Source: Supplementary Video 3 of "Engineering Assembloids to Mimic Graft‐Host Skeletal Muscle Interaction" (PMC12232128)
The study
The authors place neuromuscular organoids (NMOs), made from human induced pluripotent stem cells, on decellularized mouse diaphragm pre-seeded with human muscle progenitor cells (rSkM), and study the combined culture (NMO-rSkM assembloid) as a model of graft and host muscle.

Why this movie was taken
It is part of the tests of the muscle compartment with acetylcholine (ACh, final 10 µM), which acts directly on receptors on muscle fibres. The assembloid is at day 35 of co-culture and loaded with Fluo-4 (green, brighter when calcium rises); cells without GFP were used. Whole-mount fluorescence stereomicroscopy, acquired at 5 frames per second and shown at 40. Scale bar 1 mm. The first frame is labelled "ACh 10uM"; the last has no label. The legend also lists a sample treated for 12 h with α-bungarotoxin (BTX, which binds muscle ACh receptors), but no BTX label is seen in the two frames checked, so whether and where that part appears is unsure.

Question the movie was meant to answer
Do the tissue's movement and Fluo-4 signal change around ACh addition, and, if a BTX-treated part is included, does it behave differently?

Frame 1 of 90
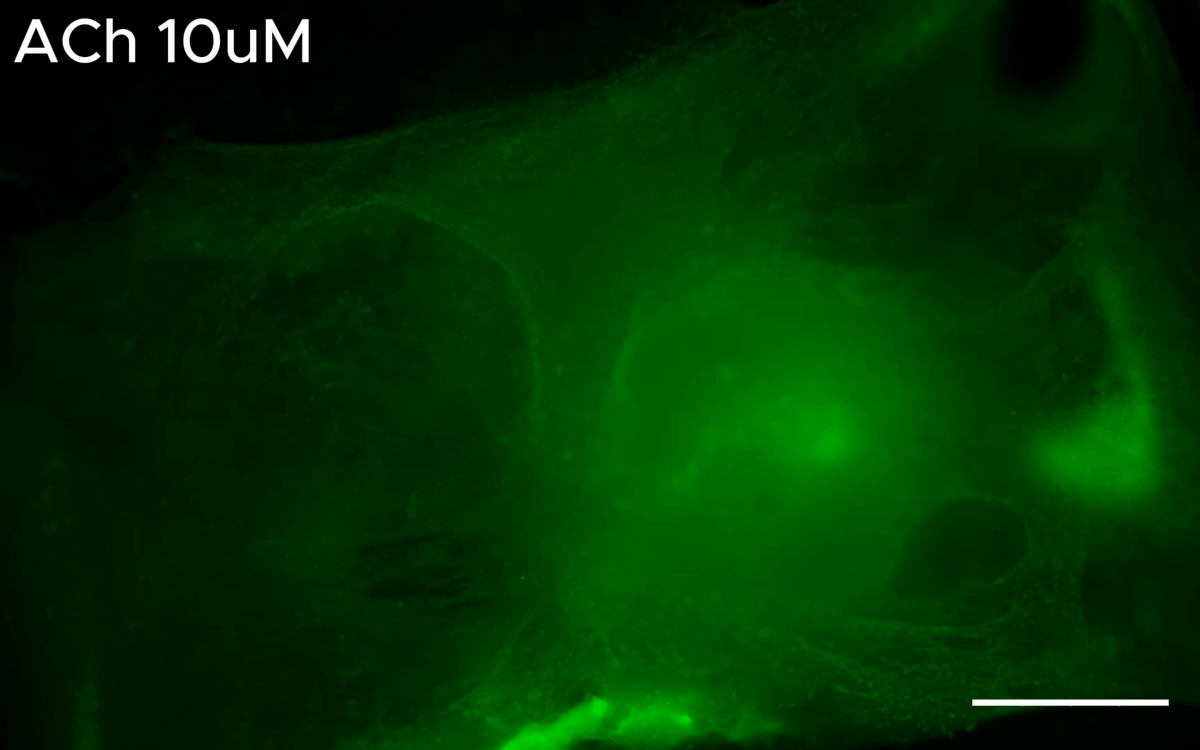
This assembloid joins two human tissues: a neuromuscular organoid carrying its own neurons and muscle, standing in for the host or graft partner, and muscle progenitor-derived cells that have repopulated a decellularized mouse diaphragm. The thick, blurred Fluo-4 mass is probably the organoid, rising above the focal plane, and the thinner sheet around it is probably the recellularized matrix. Fine, aligned strands curve around gaps in the sheet and run along its edge, which suggests elongated cells or matrix fibres under tension, though Fluo-4 alone cannot identify them as myotubes.

In skeletal muscle generally, ACh opens nicotinic receptors and depolarizes the fibre; the voltage sensor Cav1.1 then triggers RyR1 to release calcium from the sarcoplasmic reticulum, and calcium binding to troponin permits contraction. Bath-applied ACh bypasses the motor nerve terminal, so it tests whether the muscle has receptors coupled to contraction. It could also act on receptors on the organoid's neurons.

Here the sheet is dim and the organoid and a few thick patches are brighter, which may reflect tissue depth and dye loading as much as calcium. The ACh label does not show whether the drug has already reached the cells, so this single frame gives a reference, not proven rest.

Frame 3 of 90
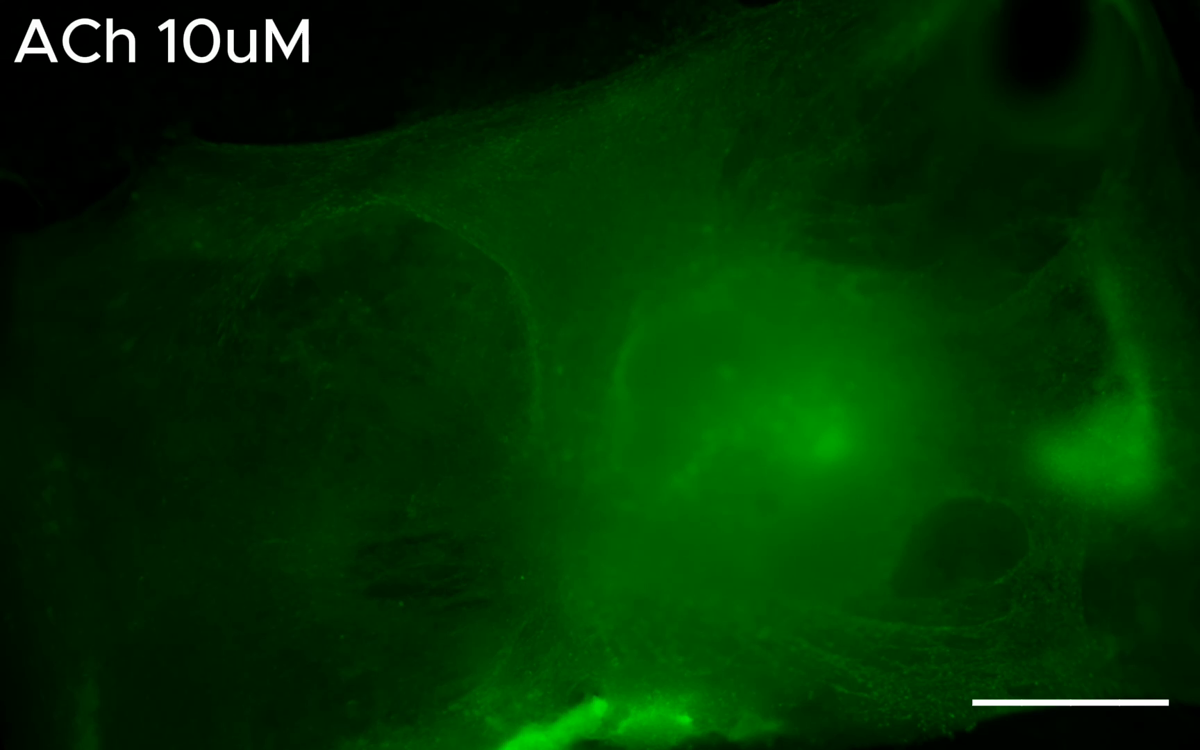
The assembloid stays quiet over this short interval: neither the organoid nor the sheet shows a contraction or a calcium rise that can be told from frame-to-frame flicker. The strands bordering the gaps hold their curvature, and small bright points in the sheet and over the organoid keep their spacing, so no muscle is visibly shortening and pulling on the shared matrix. Fluo-4 brightness in the organoid and the thick patches is also steady, which fits a stable dye and tissue-depth pattern better than a calcium transient in progress.

This gives a short baseline for movement as well as signal. It does not show that the muscle is unresponsive: ACh may not have reached the fibres yet, since bath-applied drug has to mix and diffuse into thick tissue. Alternatively, ACh is already present and the fibres are between contractions or desensitized, or activity is confined to fibres too few or too deep to resolve.

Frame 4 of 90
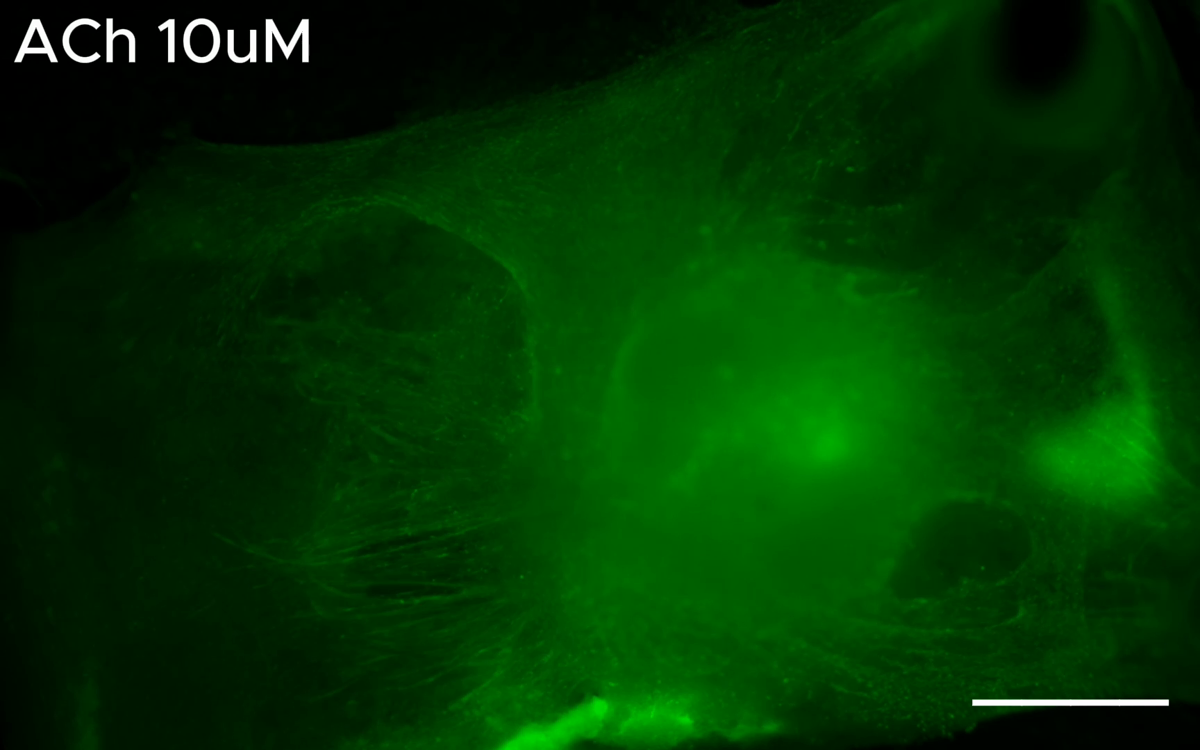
Muscle-like cells across the sheet raise their cytosolic calcium together, the first clear response. In the bundle of parallel strands beside the organoid, Fluo-4 jumps by about 20% within one frame, and the whole bundle emerges from the dim sheet. The thick patch on the organoid's far side gains about 15% and the organoid about 5%, though part of the organoid's gain may be light from the sheet beneath it. The far end of the sheet does not change, so this is not a change in illumination. Focus may help to sharpen the strands, but refocusing mainly redistributes light, and here areas about a millimetre wide brighten with no neighbour dimming to match.

This makes myotubes likelier than bare matrix fibres. Probably ACh has opened their nicotinic receptors, triggering calcium release; engineered human muscle is known to answer ACh with calcium transients and force [PMC5760720]. Input from the organoid's motor neurons could also recruit many fibres at once. Movement has barely begun: the sheet above the organoid has shifted by only about 7 µm while calcium has already made most of its rise, the order expected if calcium drives shortening. If the authors trimmed frames here, the rise may be less abrupt than it looks.

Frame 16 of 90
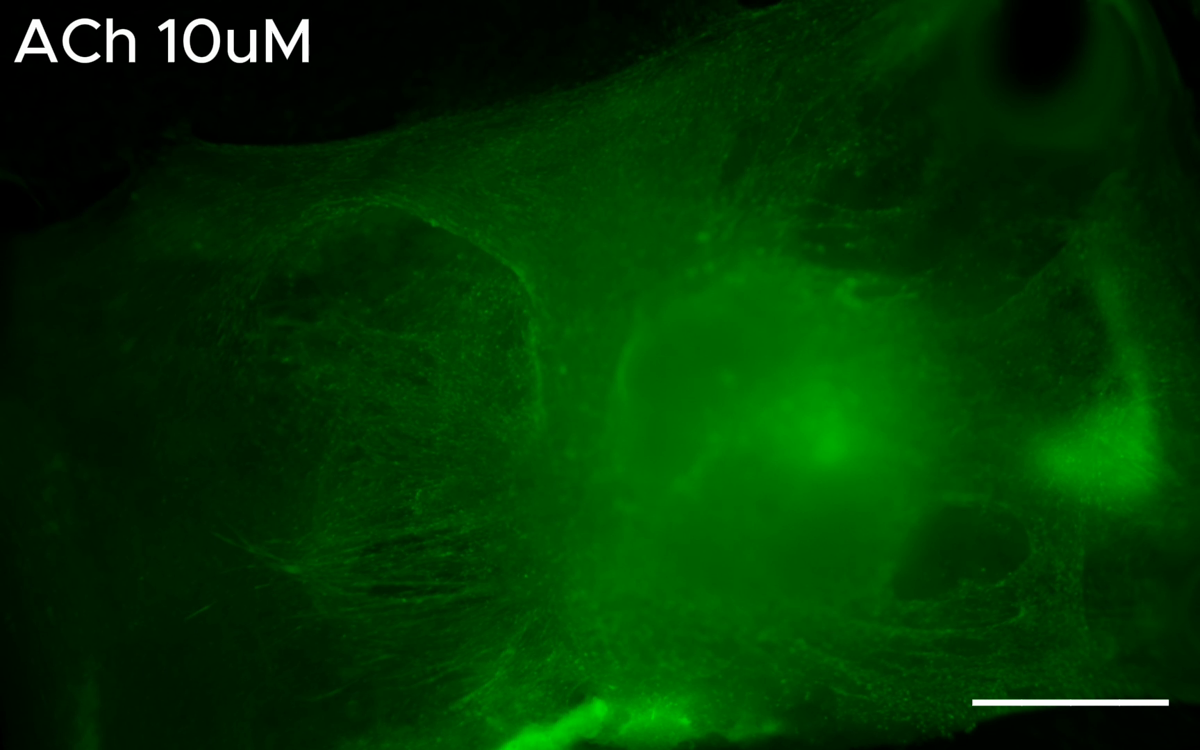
The sheet contracts, following its calcium rise. Fluo-4 in the strands beside the organoid keeps climbing to about 32% above the starting level near frame 10, then eases to 29%; the organoid reaches about 7%. Meanwhile the tissue draws inward from several sides: the strands and the far patch move about 13 µm toward the organoid from opposite sides, and the sheet above it shifts by about 25–30 µm toward it. The far end of the sheet stays within 1 µm, so the preparation has not simply slid across the view.

Movement that converges on one region is what myotubes pulling on a shared matrix would produce; fluid stirred by ACh addition would more probably push the tissue one way. Calcium peaks while the tissue is still moving, which fits activation leading force. The shortening builds over about two seconds, slower than a single twitch, probably because many fibres stay active in bath-applied ACh and pull on a compliant matrix, though slower non-muscle contractility could add to it.

Many small points, probably rounded cells or debris, become distinct as some strands soften, so the sheet also flexes in depth. That flexing accompanies the calcium signal and does not account for it.

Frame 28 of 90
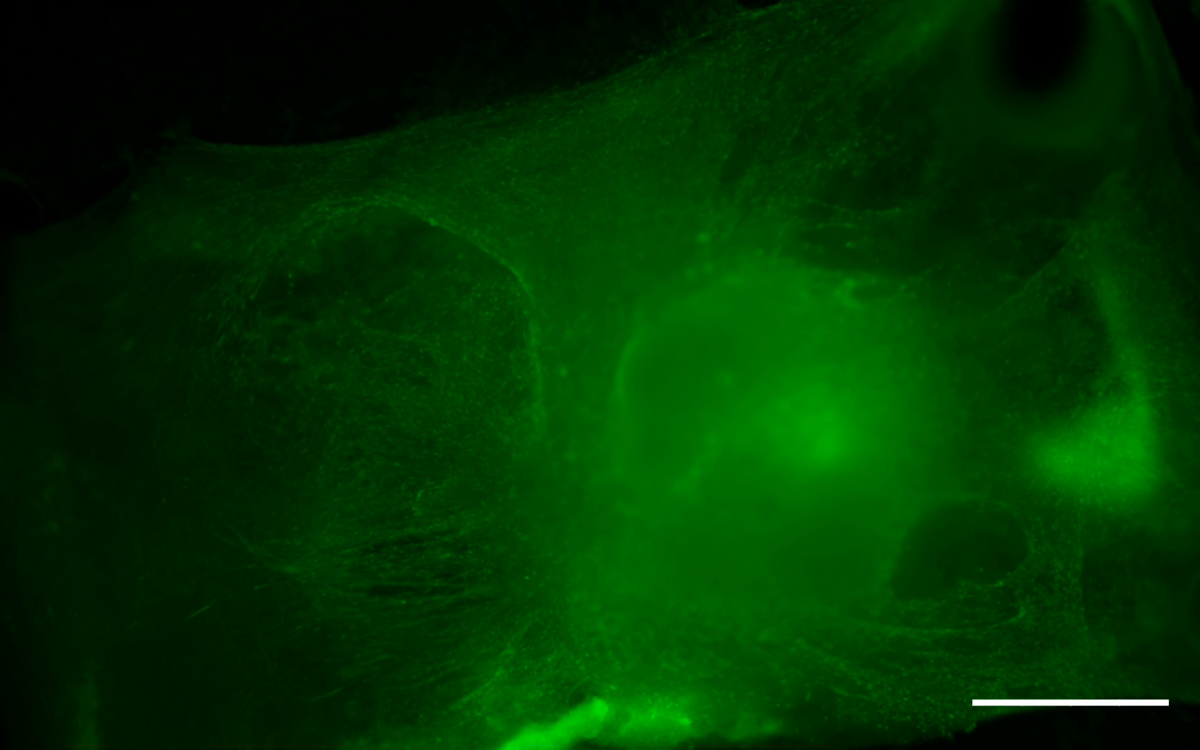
The muscle cells are lowering their calcium while the tissue stays drawn in. Fluo-4 in the strands beside the organoid falls steadily from about 29% to 22% above the starting level, in the far patch from 14% to 10%, and in the organoid from about 7% to 5%. The fall is shared, so it is a decaying response and not one region leaving focus as another enters it. The sheet keeps nearly all of its inward displacement, and no separate twitch is superimposed on it.

Calcium falling before the tissue lengthens is expected in muscle generally: pumps return calcium to the sarcoplasmic reticulum, cross-bridges then detach, and the stretched matrix pulls the cells back more slowly. Here the sustained shape looks like a slow contracture. If ACh remains, nicotinic receptors may be desensitizing and any acetylcholinesterase present may be breaking it down; both are known to limit muscle responses, but neither is shown here. The ACh label disappears at the end of this interval, which does not show washout.

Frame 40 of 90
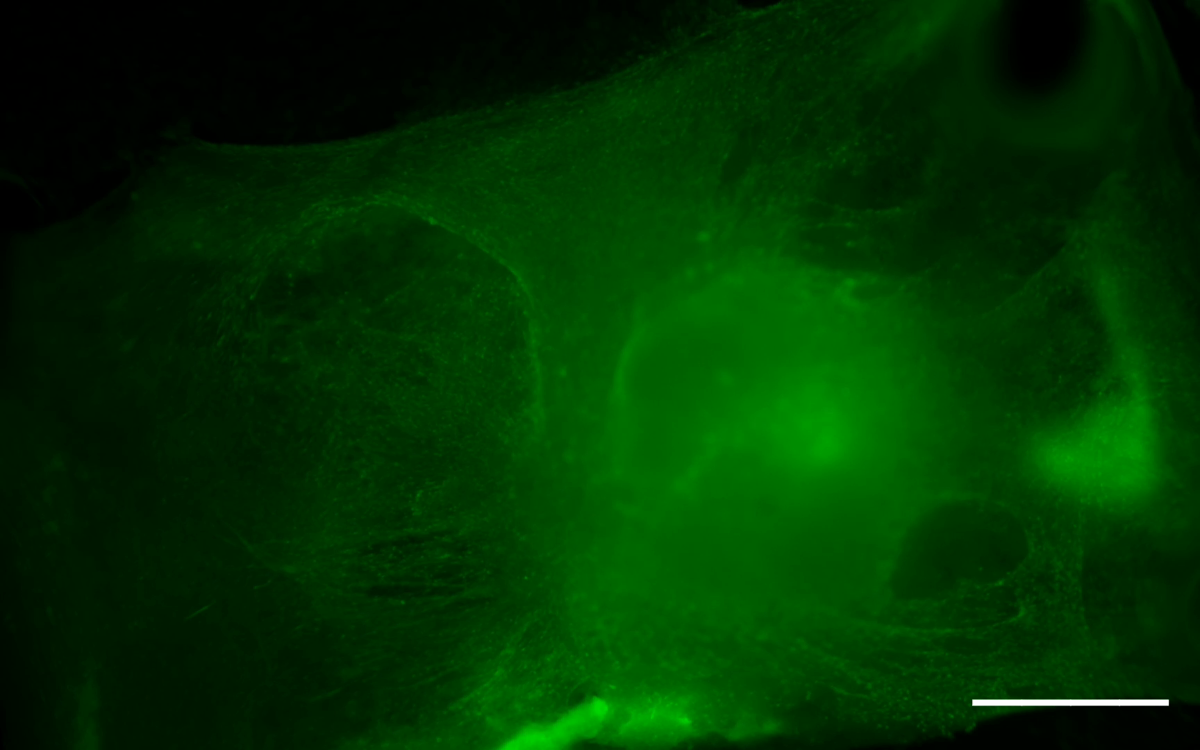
The contracted sheet starts to relax as its calcium continues to fall. Fluo-4 in the strands beside the organoid drops from about 22% to 17% above the starting level and in the organoid from about 5% to 3%. The strands and the far patch, which had been pulled toward the organoid from opposite sides, each return by roughly 2–3 µm, and the sheet above the organoid by a similar distance. The movement is too slow to notice between neighbouring frames, but it has the direction expected when myotubes stop pulling and the elastic matrix recoils.

The far end of the sheet holds a constant signal throughout, so dye bleaching cannot explain the decline. No travelling calcium wave or repeated twitch appears, which argues for one prolonged response to ACh and against rhythmic contraction. Receptor desensitization, loss of ACh, or calcium reuptake outpacing entry could each end it, and this recording does not separate them.

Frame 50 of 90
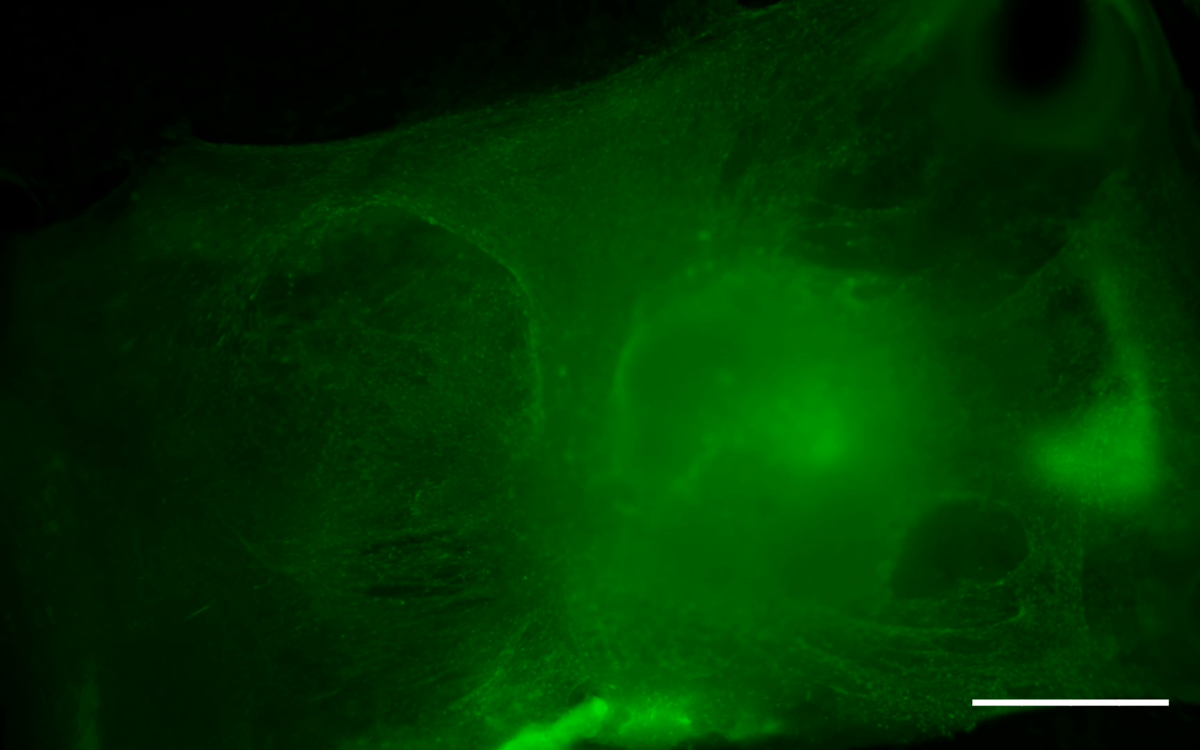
Recovery from the response continues but remains incomplete. Fluo-4 in the strands beside the organoid slips from about 17% to 15% above the starting level, while the organoid falls to about 2%, so the sheet still holds raised calcium after the organoid has nearly recovered. The strands and the far patch recoil by another 2–3 µm, yet the tissue keeps well over half of its inward displacement. No twitch is superimposed.

If each movie frame is one acquired frame, this interval lasts about two seconds and the whole response about nine. A long calcium tail suggests that entry or release continues at a low level, as would happen if some ACh remains bound to receptors that have not desensitized. In other preparations the muscle receptor's current falls to a small steady level while ACh is still bound [PMC8366537], which would give such a tail, but slow calcium clearance in immature myotubes would look the same. No BTX label marks a change of sample and the same tissue remains in view, so this decline cannot be attributed to receptor block.

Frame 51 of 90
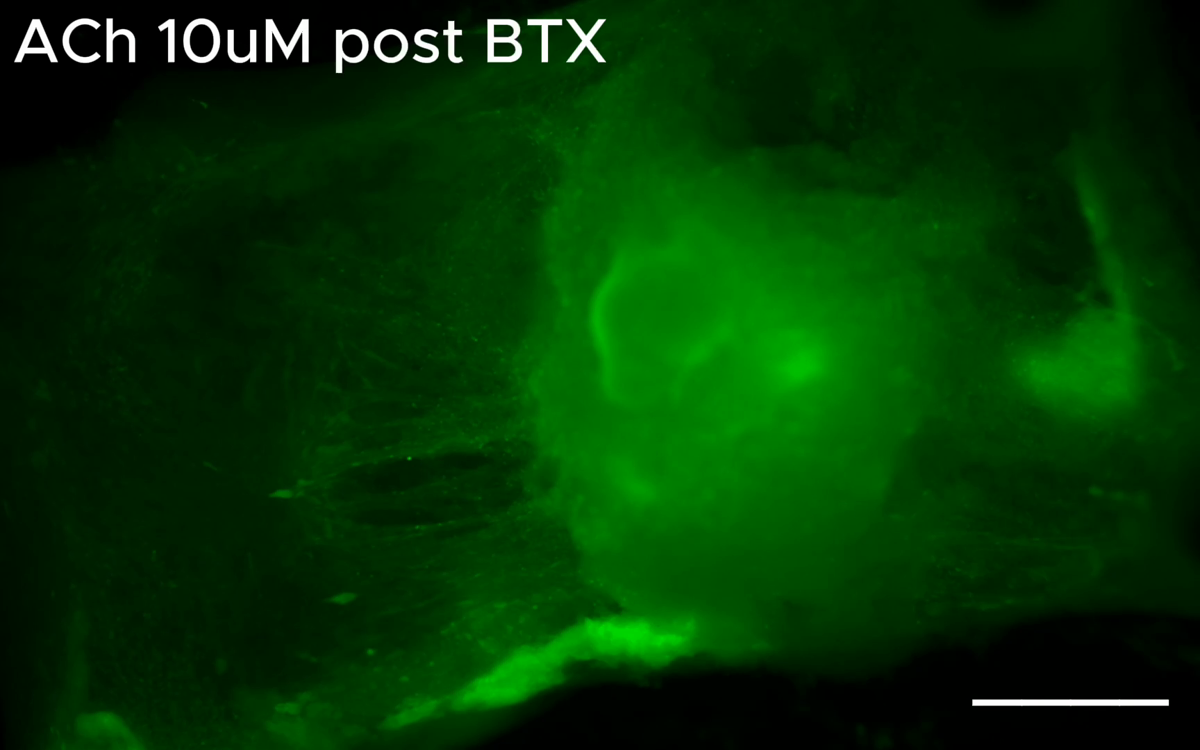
The assembloid is now seen after receptor block: the new label, "ACh 10uM post BTX", marks a cut to the second recording, so nothing between these two frames is a response to ACh. The organoid's bright core, the far thick patch, the slit-like gaps and the bright strip along the edge keep roughly the same arrangement, so this is probably the same assembloid, re-imaged after the 12 h treatment.

The organoid now has a clearer margin, the slits beside it look wider with strands converging on it, the lower edge of the sheet is drawn in, and the round gap on its far side can no longer be made out. Cells may have compacted and pulled on the matrix over those hours, but handling, tilt or a different focus could also explain this. Fluo-4 levels cannot be compared across the cut.

α-Bungarotoxin binds the muscle nicotinic receptor's α-subunit almost irreversibly, so ACh should no longer depolarize the fibres, although direct excitation and calcium release should be spared. The untreated tissue gave a clear calcium rise and an inward pull, so the following frames can test whether both are lost.

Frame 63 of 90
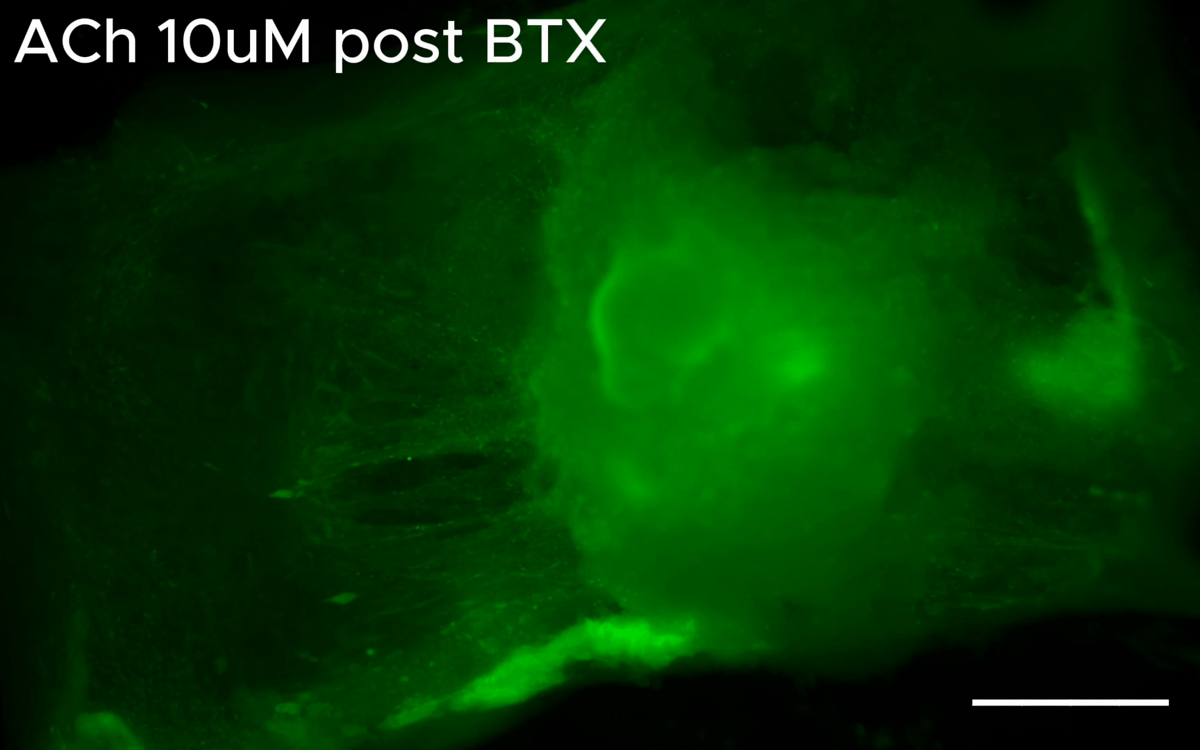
After BTX the assembloid no longer answers as a whole, but some of its fibres still fire. At frame 55 several fibre groups brighten together by a few percent and fade within about four frames: strands beside the slits, a thin fibre below them, and fibres on the organoid's far side. The thin fibre, about 1 mm long, fires again alone at frame 62. At frame 60 another millimetre-long fibre group beyond the organoid rises by about 8% and stays high.

Such length and alignment suggest myotubes, although axon bundles are not excluded. Cultured human myotubes are known to show spontaneous calcium transients [PMC5760720], and calcium release inside the fibre does not need open nicotinic receptors. The near-simultaneous flash suggests a common trigger, perhaps a mechanical one or nerve input through an incomplete block.

Neither sheet nor organoid shows the broad rise or inward pull of the first recording; the strands and slit borders hold within about 1–2 µm. A floating fragment jumps about 0.4 mm between frames 59 and 60, ten times its usual step, so fluid was probably added or frames were trimmed there. The tissue hardly moves across that point, which weakens passive stirring as the cause of the untreated movement.

